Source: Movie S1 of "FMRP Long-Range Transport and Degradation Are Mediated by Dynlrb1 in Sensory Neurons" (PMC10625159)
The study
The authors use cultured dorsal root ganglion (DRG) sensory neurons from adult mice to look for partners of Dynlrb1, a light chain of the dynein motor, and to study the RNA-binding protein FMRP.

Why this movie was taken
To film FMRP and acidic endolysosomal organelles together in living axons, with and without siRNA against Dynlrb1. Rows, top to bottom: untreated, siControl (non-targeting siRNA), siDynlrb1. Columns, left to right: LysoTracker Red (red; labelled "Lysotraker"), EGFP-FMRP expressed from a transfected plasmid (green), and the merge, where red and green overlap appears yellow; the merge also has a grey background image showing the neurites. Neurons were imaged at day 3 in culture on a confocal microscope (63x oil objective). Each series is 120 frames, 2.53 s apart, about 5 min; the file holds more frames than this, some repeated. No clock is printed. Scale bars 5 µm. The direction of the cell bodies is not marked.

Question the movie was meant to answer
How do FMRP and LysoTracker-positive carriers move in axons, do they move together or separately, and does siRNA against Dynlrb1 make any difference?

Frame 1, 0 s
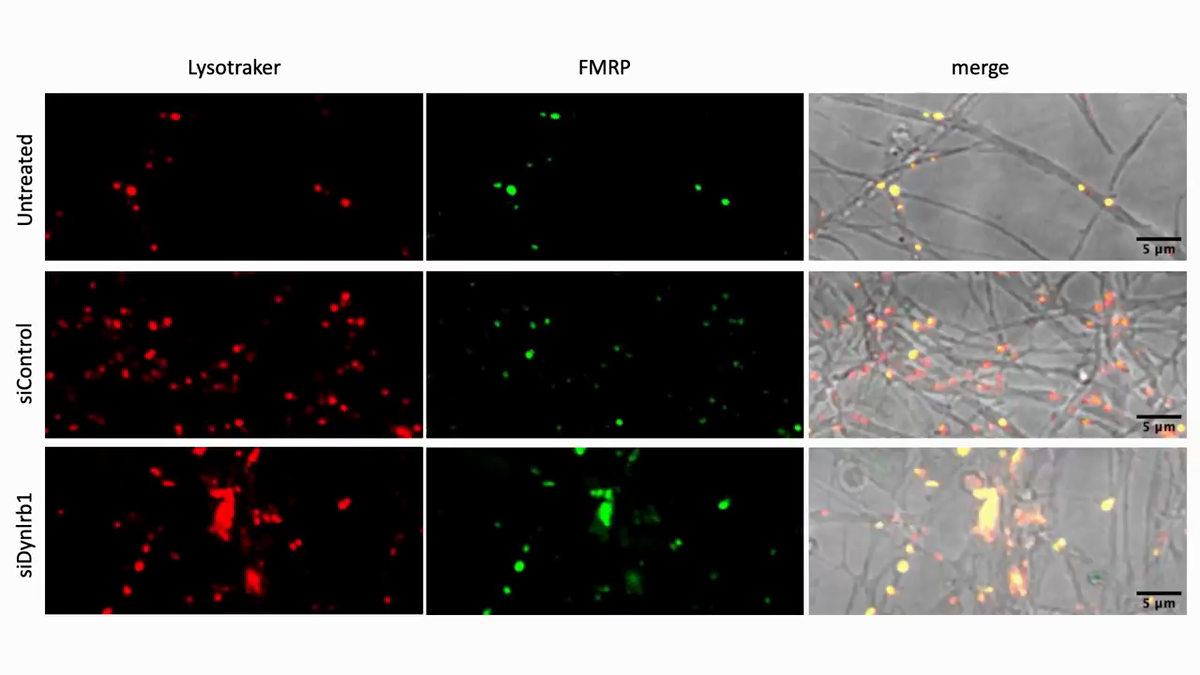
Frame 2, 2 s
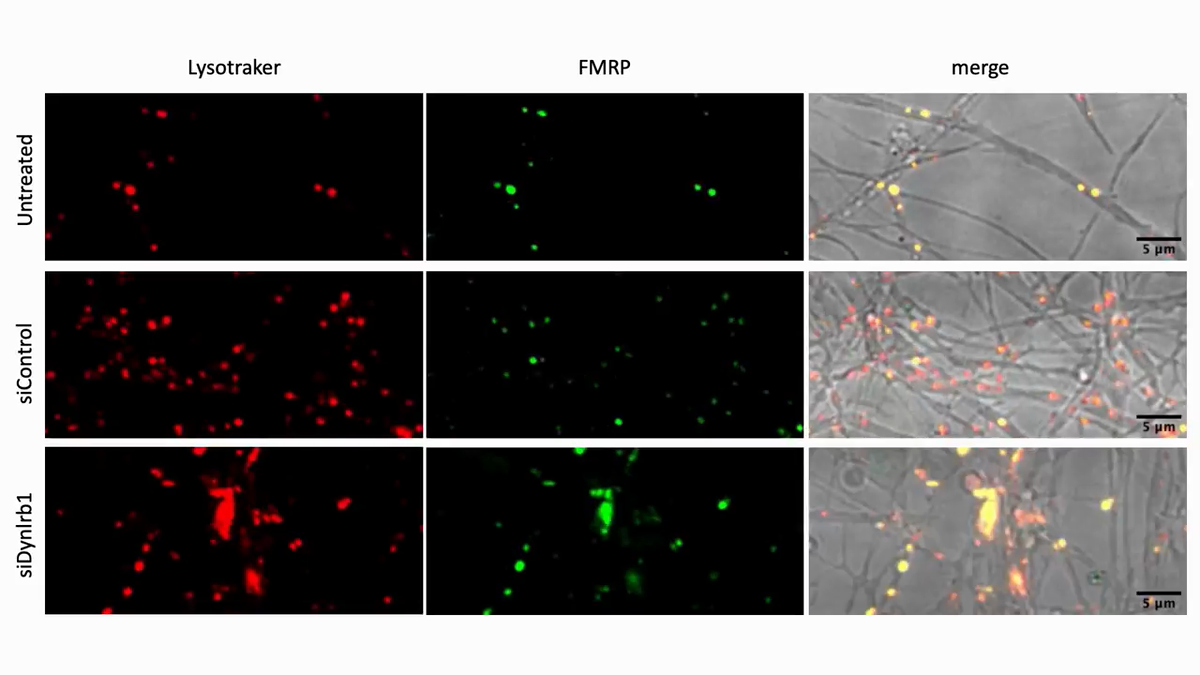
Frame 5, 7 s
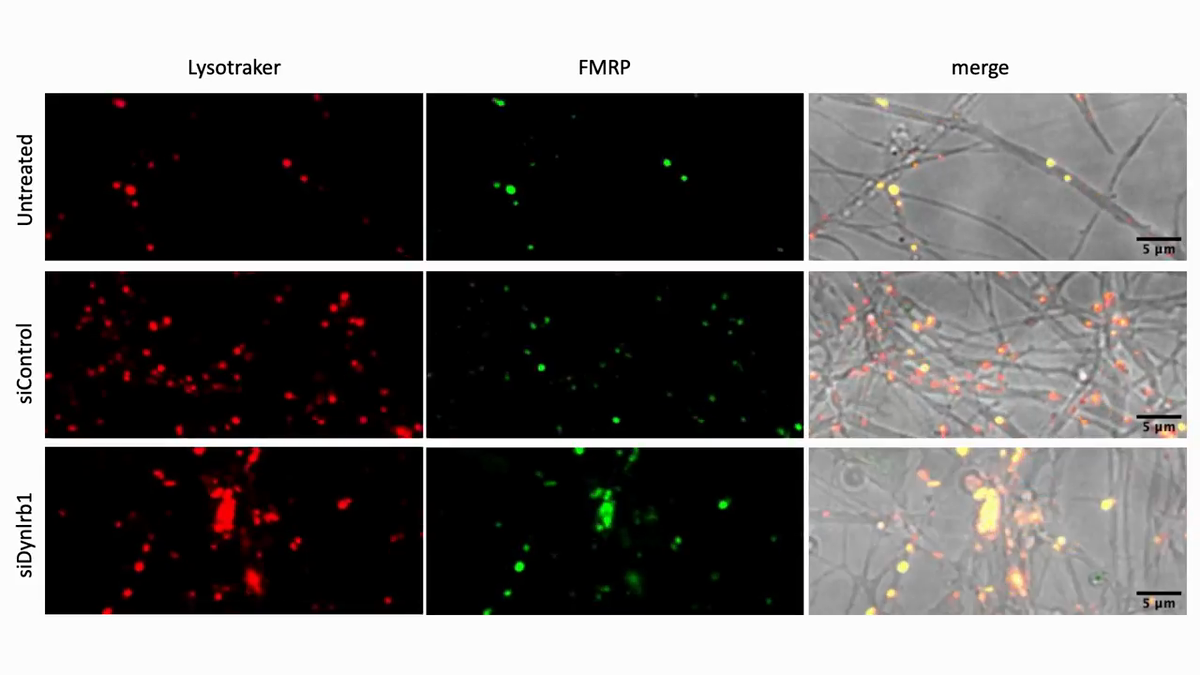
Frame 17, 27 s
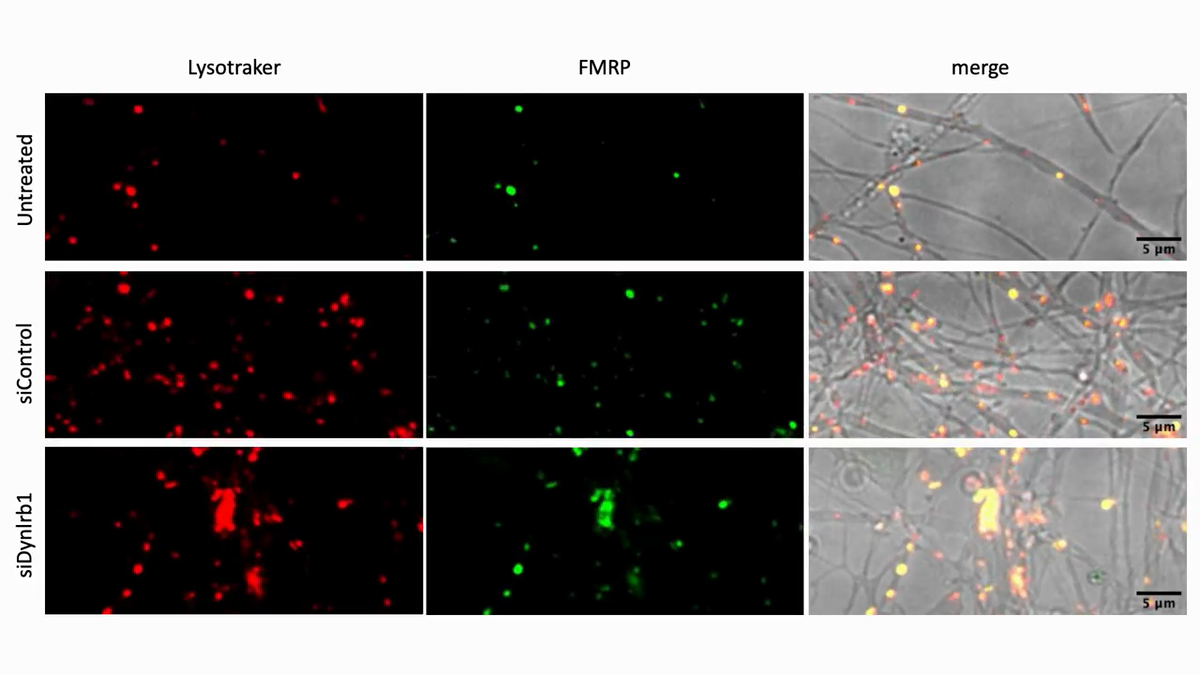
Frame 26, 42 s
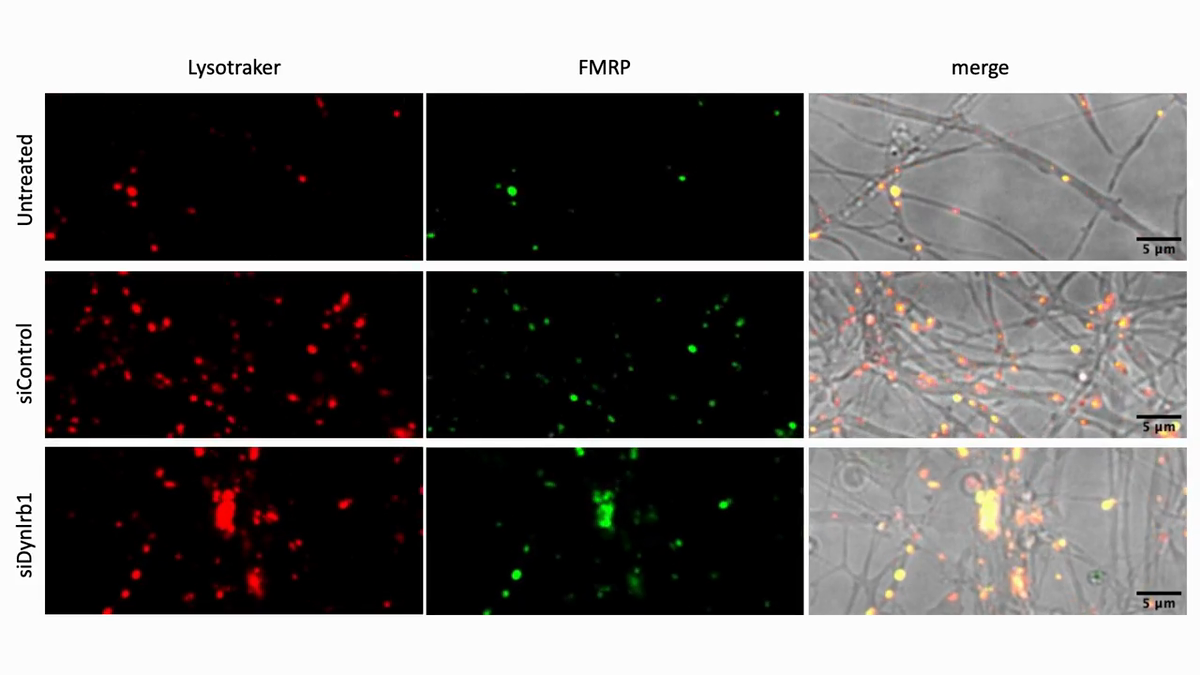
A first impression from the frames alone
Green (FMRP) signal rises on parked acidic organelles during imaging while LysoTracker barely changes. Seen: siControl starts with many LysoTracker organelles that have little green signal. Over the next two minutes more of the same stationary organelles become clearly double-positive. By the earlier estimate, their green signal more than doubles while LysoTracker stays almost level. Static bleed-through or organelles arriving from elsewhere do not easily explain a rise in place. Three readings are possible. FMRP could be recruited from the cytosol onto organelles within minutes, which would be new. Acid-quenched EGFP inside the lumen could brighten as pH rises. LysoTracker Red could photoconvert to a green product, a behaviour reported for this dye. The third reading would weaken the co-transport evidence, because a green dye product moves with its organelle.

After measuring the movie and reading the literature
Green signal brightens on parked acid organelles
In the one control-siRNA movie panel, 18 of 21 parked acidic organelles with steady red dye became greener over the filming, typically about 1.5-fold; the cause is untested, and a known tendency of this red dye to turn green under the laser is the first thing to rule out before invoking arrival of FMRP.

Cause cannot be decided here: the tests that would do so (dye alone, FMRP without dye, pH clamp, unilluminated field) do not exist in this material, and one test that could be run came out inconsistent between rows.

What is seen is narrower. In the single siControl field, 18 of 21 parked organelles with steady LysoTracker became greener, typically about 1.55-fold. Thirteen of the 14 without close neighbours did so (1.64-fold), so merging is not the general reason, although one of the strongest risers is two organelles coming together. Drop the steady-red requirement and the count weakens to 27 of 38 or 37 of 62 with shorter tracks, of which 16 lost over a third of their green. The finding therefore applies to many, not all, parked organelles in one field, and doubling is not typical. siDynlrb1 does not repeat it (10 of 25 up), and untreated has too few (3 of 5).

The dye in use, LysoTracker Red DND-99, is reported to convert from red to green (PMC8246296). Consistent with that, gains are somewhat larger on redder organelles (Spearman 0.44, N=21, p=0.046), though in all 38 residents this is only 0.32, p=0.052. If conversion builds up under the laser, residents should gain more than objects just passing through. In siControl they do (1.65 against 1.04; difference CI 0.04-1.38). In siDynlrb1 they do not: brief objects rise 1.89 against 1.18. Untreated shows no rise. I therefore hold photoconversion as the leading candidate at about 40%.

Focus or movement remains serious at 25%, because green change goes with red change on the same organelle (0.59-0.81). FMRP recruitment (15%) would account for uneven behaviour, but its key prediction, loss of cytosolic green, is hidden by black clipping. Rising lumenal pH (12%) fits poorly with steady red. Display effects (8%) may exaggerate folds.

The paper does not plot green over time. Figs 3 and 4 were opened; the supplement's legends were read but its images could not be opened. In Fig. 3E a very red parked organelle is only moderately green while a dimmer mover is strongly green, so green is not dye alone. The FMRP/Lamp1 proximity assay, without LysoTracker, supports association independently. What is left as new is a caution: here, green on parked acidic organelles is not constant over five minutes, and dye-only fields should be imaged.

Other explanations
1. Focus, chromatic, movement or neighbour effects, about 25%. For: green change correlates with red change (0.59-0.81); green profile broadens slightly (2.77 -> 2.51); one merger. Against: 13 of 14 isolated organelles rise; detrended green is uncorrelated between organelles (-0.02); left 1.58, right 1.40. No z-stack, so untested.

2. EGFP-FMRP recruitment from cytosol, about 15%. For: organelles differ widely, some fade; FMRP/Lamp1 association reduced by Anxa11 depletion in the paper. Against: nothing here is FMRP-specific; some dependence on red. Needed test, loss of cytosolic green, cannot be run: background is clipped to zero.

3. Relief of acid quenching of lumenal EGFP, about 12%. For: paper cites overexpressed FMRP inside lysosomes. Against: red is steady on the risers; siDynlrb1 loses most red yet shows no absolute green gain (10 of 25 up). No pH measurement.

4. Display, gain or compression, about 8%. For: early green spots are greyish; black clipping inflates fold change; brightfield detail rises slightly early in all rows. Against: survives luma correction; siControl brief objects do not rise (1.04, track CI 0.84-1.37).

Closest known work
Nearest opened: PMC8246296, blue-conversion of dyes giving false colocalisation; it says DND-99 was previously reported to convert red to green. Same dye and pitfall; not axons, FMRP or a five-minute confocal series. Its source, Freundt et al. 2007 Cell Research, was not opened (seen as citation; search 33 did not return it).

PMC11543600 (opened): photoconversion under confocal imaging; it also found converted dyes 20-100 times dimmer on 488 nm excitation than ordinary green dyes, a point against a large effect, though for other dyes.

PMC6890474 (opened): 488 nm stimulation of Opto-ANXA11 brings G3BP1 granules to lysosomes; different protein and engineered trigger.

PMC6333918 (opened): RNA granules on Rab7a endosomes in axons; no such green rise in passages read.

Left as new: only the per-organelle measurement of rising green in this FMRP/LysoTracker movie, cause open.

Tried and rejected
Repeated frames removed. Chroma loss: luma correction reduces the rise from 1.9x to 1.8x. Mergers: explain one riser, not the isolated 14. Shared fluctuation: correlation -0.02; spatial halves similar. Exposure-time test: supports dye conversion in siControl, contradicted by siDynlrb1, so withdrawn as a general argument. Frame-block confidence intervals replaced by track bootstrap. Pixelwise test too sparse; its first run gave no output. Whole-panel green alone rejected: bright objects also rise in number, 5.8 to 12.6 per frame.

